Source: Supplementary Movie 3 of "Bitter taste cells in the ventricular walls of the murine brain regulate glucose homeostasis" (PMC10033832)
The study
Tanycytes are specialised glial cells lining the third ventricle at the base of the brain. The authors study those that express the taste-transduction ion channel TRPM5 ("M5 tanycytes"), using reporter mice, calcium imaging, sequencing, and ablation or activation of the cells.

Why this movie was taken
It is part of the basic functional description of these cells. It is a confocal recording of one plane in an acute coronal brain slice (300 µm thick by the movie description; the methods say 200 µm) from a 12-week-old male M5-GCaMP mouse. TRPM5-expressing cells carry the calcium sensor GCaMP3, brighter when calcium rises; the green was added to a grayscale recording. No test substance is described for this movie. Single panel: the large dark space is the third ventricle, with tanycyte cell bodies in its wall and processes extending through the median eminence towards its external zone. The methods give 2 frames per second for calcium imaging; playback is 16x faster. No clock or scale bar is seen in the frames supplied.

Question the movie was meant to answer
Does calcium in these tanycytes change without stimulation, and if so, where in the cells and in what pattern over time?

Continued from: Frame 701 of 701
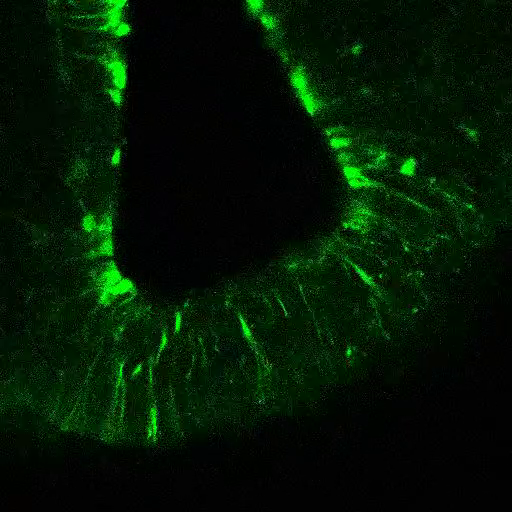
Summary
M5 tanycytes line the third ventricle and send basal processes into the surrounding tissue. Floor processes cross the median eminence, and some visibly reach its outer edge. As known from other work, tanycyte endfeet there meet portal capillaries and hormone-releasing terminals (PMC5589884). A calcium rise could open TRPM5, but this movie does not show channel activity.

At 2 frames per second, the recording covers about 350 s. GCaMP3 signal repeatedly rises and falls in place along single processes, and the bright edge often travels. In one corner tanycyte, about 17 pulses enter the outer process, on average 19 s apart. About eight large rises, 23 to 48 s apart, fill most of the process; most of the other pulses die part-way. A full wave takes about 4 to 9 s to cross the visible cell. Its forked neighbour pulses about every 13 s, and in 23 of 24 paired pulses the fork brightens before the proximal process. A short mid-floor process pulses about every 12 s. Store release followed by pumping is a plausible mechanism, but it was not tested.

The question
Yes: calcium changes without a described stimulus, mainly in the basal processes of floor tanycytes and sometimes at their apical ends. The tissue shifts sideways by less than one pixel, a fixed bright body nearby shows no pulses, and neighbouring processes are mostly uncorrelated. Tissue movement or focal drift would not readily give such independent, travelling pulses, although slow dimming of the whole field could reflect bleaching or slight drift.

Waves run in both directions. Basal-to-apical is most common, as in the corner and forked cells. Apical-to-basal spread occurs in a floor cell near the corner (frames 197 to 222) and in a mid-floor cell (frames 643 to 649). In the corner cell, fronts also converge from both ends (frame 127) or leave a proximal site both ways (frames 593 to 605). The cells are mostly out of step, and no wave is seen crossing between them, although the corner cell and its floor neighbour often rise at similar times. Most wall somata stay steady, but many are near saturation, so this does not prove inactivity; one oval soma beside the wall does fluctuate. Overlapping processes limit tracing of some cells to a single soma and endfoot.

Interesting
1. Waves often begin on the basal side, yet only some reach the ventricle. This could mean that the part near the endfeet is the usual trigger zone and that refilling of stores decides whether a wave spreads. Confidence is high for failed waves and moderate for the usual direction; the mechanism is a guess. Imaging whole cells in three dimensions, then depleting stores, removing external calcium or blocking receptors for ATP, would test it.

2. Neighbouring cells have different rhythms, from about 12 s to more than 20 s, and both directions occur in one cell. Pacing may therefore be set within each cell rather than by a shared signal. Confidence is moderate. The similar timing of the corner cell and one floor neighbour could be chance or weak coupling, which blocking gap junctions would test.

3. Floor processes are active while wall somata stay bright and steady. Wall and floor tanycytes may differ, or processes may signal separately from somata. Confidence is low because bright somata may saturate. Imaging identified whole cells at lower gain, with a calcium-insensitive red protein, would compare them fairly.

4. A compact, steadily bright body lies in the tissue beside the ventricle, apart from the wall, throughout. It could be a displaced tanycyte, another cell of the TRPM5 lineage or a thick process cut across. Its presence is certain, its identity is not. Reconstruction in depth with tanycyte, neuronal and TRPM5 markers would identify it.

